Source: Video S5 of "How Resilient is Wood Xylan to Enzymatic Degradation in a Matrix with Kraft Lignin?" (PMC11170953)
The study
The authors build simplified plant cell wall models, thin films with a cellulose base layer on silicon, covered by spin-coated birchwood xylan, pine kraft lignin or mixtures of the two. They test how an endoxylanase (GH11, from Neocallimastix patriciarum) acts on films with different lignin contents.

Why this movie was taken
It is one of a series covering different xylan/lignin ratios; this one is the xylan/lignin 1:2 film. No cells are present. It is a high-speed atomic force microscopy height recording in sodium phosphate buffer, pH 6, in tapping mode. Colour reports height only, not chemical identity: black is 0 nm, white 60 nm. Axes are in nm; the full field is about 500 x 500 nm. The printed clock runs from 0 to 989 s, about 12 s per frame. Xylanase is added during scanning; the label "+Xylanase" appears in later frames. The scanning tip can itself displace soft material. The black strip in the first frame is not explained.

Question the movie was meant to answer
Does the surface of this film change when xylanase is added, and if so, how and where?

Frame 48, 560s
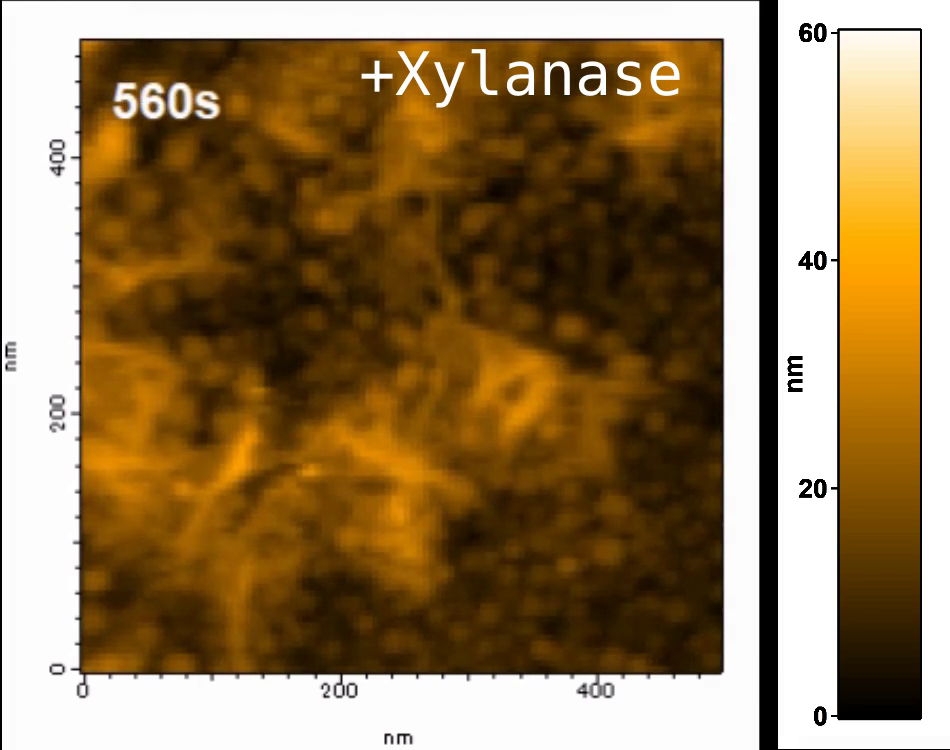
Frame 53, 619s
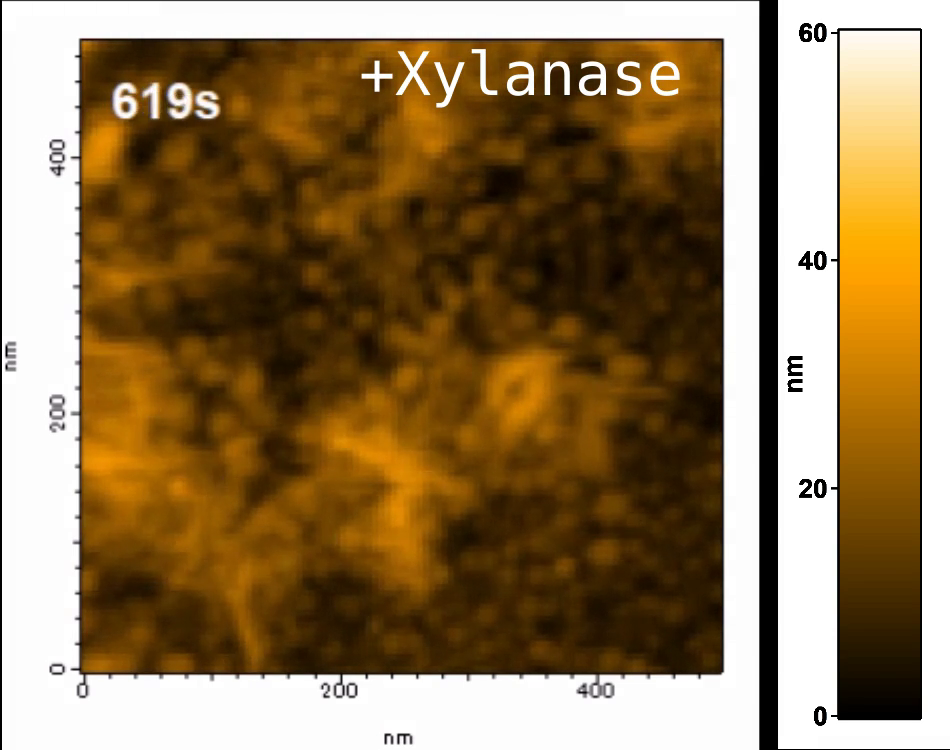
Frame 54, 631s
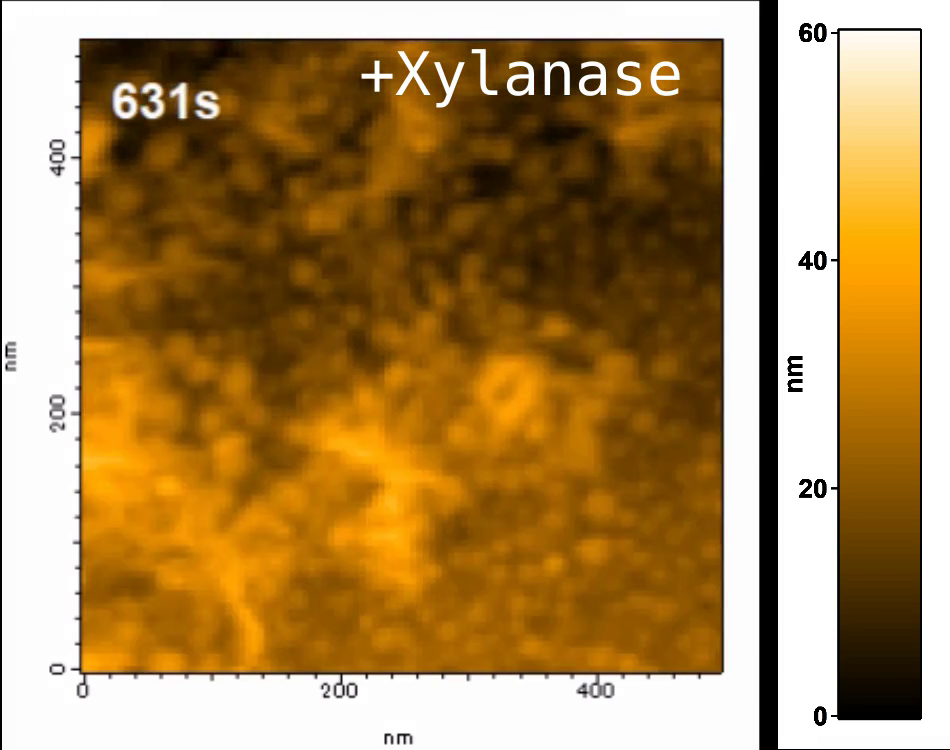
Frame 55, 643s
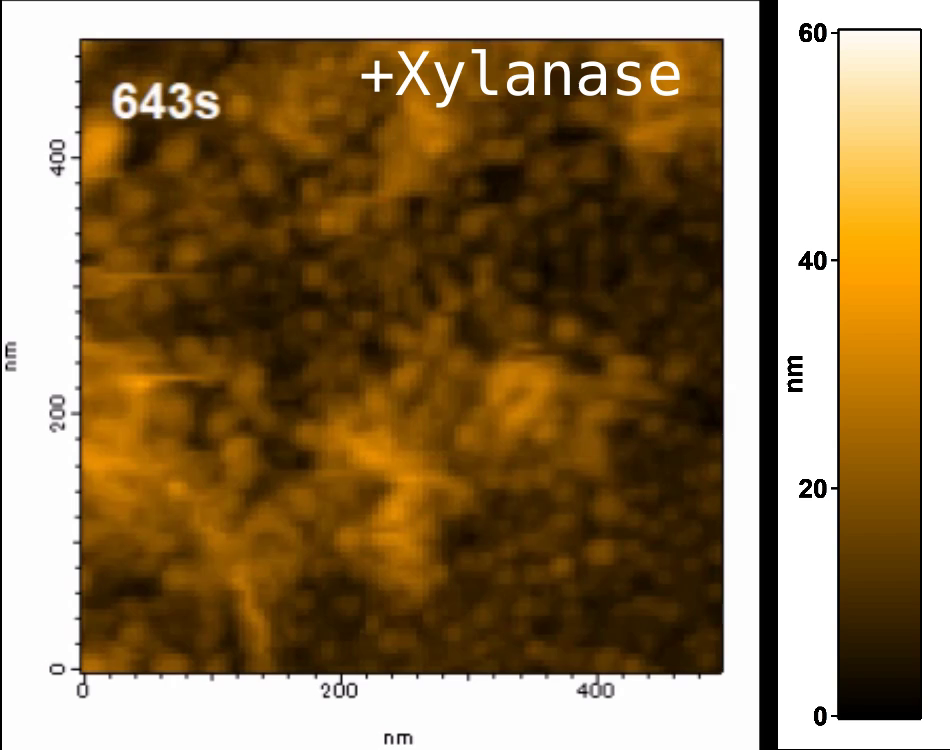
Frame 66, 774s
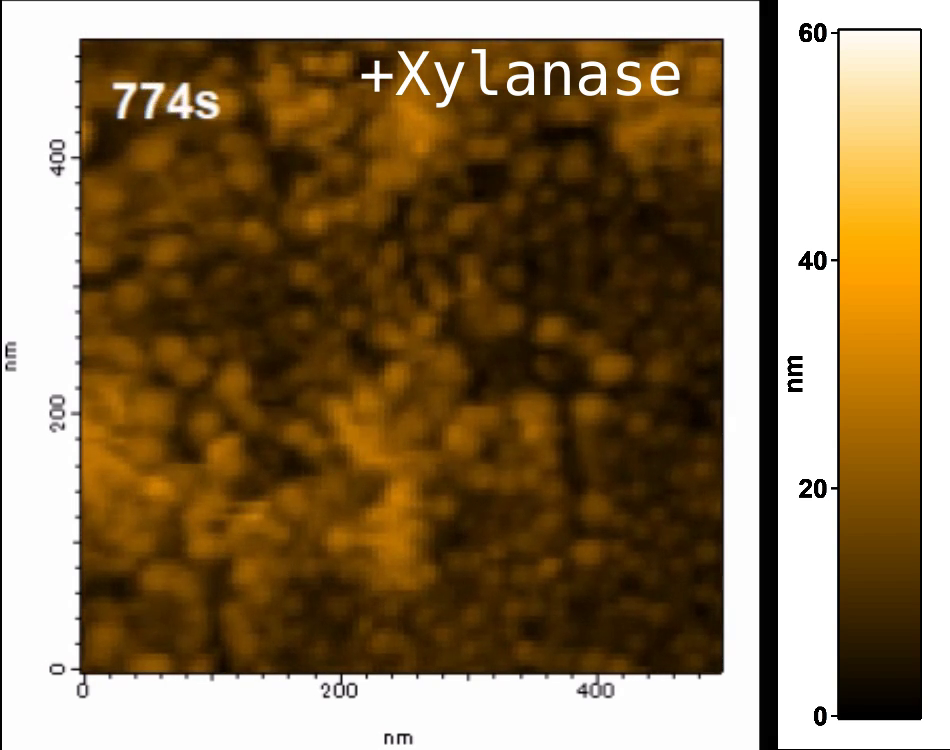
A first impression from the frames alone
Raised structures fail one at a time after a delay, while the low ground stays level. Seen: after the xylanase label (441 s) the patch goes by 488 s, the upright ridge by 584 s, the linking strand by 607 s, the lower-left strand by 667 s, the pit rim by 703 s, and the upper ridge and upper crest by 881 s. Most stand, thin or lean for many scans and then vanish within a few, while the right-hand floor barely changes. Established: GH11 cuts xylan internally and cannot cut lignin. Inference: each structure fails once enough xylan links are cut that it no longer bears the tip force, so its lifetime would report load-bearing xylan content or thickness rather than a uniform erosion rate. Streaks along the scan lines at failing sites mean cumulative tip wear could give the same order.

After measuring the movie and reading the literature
Enzyme-treated xylan lumps vanish piece by piece
After a xylan-cutting enzyme is added, tall soft features of one xylan and lignin film vanish largely in short local drops at different times; the enzyme probably weakens them and the scanning tip sweeps them away, but a lignin-free film loses features in the same way before any enzyme is added, so the cause is not proved.

The tests that would settle the cause, inactive enzyme at the same force and areas left unscanned, are not among the movies. What follows is one field of one film.

The film begins as ropes and mounds, assigned by the authors to xylan, on granular ground assigned to lignin. The reader saw the ropes disappear one at a time after xylanase. The pixels largely agree: six of eight named structures drop by 5-17 nm in a step, from the patch at 477 s to the upper crest at 882 s; the arm and linking strand change only 2-3 nm. Across 317 losing patches the sharpest 48 s holds a median 63% of net loss, against 32-36% in simulated smooth decline and about 105% for injected steps. Loss is bursty as a group, mixed with gradual thinning; fewer than half the patches individually exceed a linear null (45%).

Two corrections. Raised areas already fall 3-4 nm at or just before the label, when the image sharpens. And the level low ground is largely built in, because each frame's zero appears to be reset.

The best reading is enzyme weakening followed by tip removal, about 75%. For it: 3 of 549 raised patches lost over half their height in 11 frames before the label and 196 of 341 in 44 frames after it; a blend without enzyme lost 27 of 553 in 35 frames; and 21 of 44 streaks coincide with nearby drops, against 9 by chance. Against it: the first 11 frames after the label show no rise (3 of 341); 23 of 44 streaks do not coincide; streaks are not more frequent after enzyme; pure xylan loses 81 of 130 patches before any enzyme, including a strand gone within one scan; and the 1:1 movie loses at similar rates before and after (179 of 639, 152 of 462), though its imaging is unstable. So bursty loss does not need enzyme, and the enzyme's share is inferred mainly from this movie and the authors' statement.

The idea that lifetime reads out xylan content or thickness is not supported: starting height barely predicts failure time (rho 0.19), width was not tested, and composition is not visible.

The authors already say that after xylanase the tip removes xylan at any stable set point and that these movies cannot give kinetics. Their 2025 paper reports stepwise breakdown of xylan assemblies, suggests weakening by xylanase and names the tip as an alternative. What remains is a lignin-blend example of a known behaviour with measured times.

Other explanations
1. Tip wear or changed imaging force, with enzyme making little difference (about 15%). For: pure xylan 81/130 lost before enzyme; 1:1 similar before and after; 3-4 nm fall and sharpening at frames 36-37. Against: 3/549 lost just before the label here; no-enzyme blend 27/553 in 35 frames.
2. Enzyme alone, no tip help (about 7%). For: SPR, which has no tip, shows mass loss on 1:2 films; 23 of 44 streaks do not coincide with a drop. Against: 21 of 44 do, against 9.0 by chance.
3. Smooth erosion made to look stepwise by noise or display (about 3%). For: only 45% of patches exceed the linear null's 95th percentile. Against: group median 0.63 versus 0.32-0.36 with 1.5x measured noise; six named steps of 5-17 nm.

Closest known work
PMC11898079 (passages opened; same group, same GH11, HS-AFM): xylan assemblies 'appear to break down stepwise on a larger scale, which could be caused by xylanases structurally weakening the larger assemblies', with the tip named as a possible cause, and assemblies stable without enzyme. Same kind of observation, explanation and caveat. Differs: 5-6 nm assemblies on AP-mica, no lignin. Left as new: measured failure times in one lignin-blend film, and the weak link to starting height.
PMC11170953 (source, opened): tip-assisted removal after xylanase, no stepwise sequence.
PMC13010264 (passages opened): cellulose fibres, nanomechanical AFM; no-enzyme control without removal; not about stepwise collapse.
PMC4828794 (search listing only): a lead.

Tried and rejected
Smooth decline as the whole story: rejected for the group (0.63 vs 0.32-0.36). One single step in every patch: rejected (0.63 vs 1.05). Starting height (rho 0.19) or scan position (x -0.11, y 0.23) as the main order: weak. Level floor as evidence of no loss: rejected, zero appears reset per frame. More streaks after enzyme: not found. Enzyme needed for bursty loss: rejected by pure xylan before enzyme (81/130). Enzyme effect in the 1:1 movie: not shown (179/639 before, 152/462 after). Step tests in the 2:1 movie and 1:1 after enzyme: undecided. Not run: width against failure time; frames 1-24, where the reference floor is not reliable.

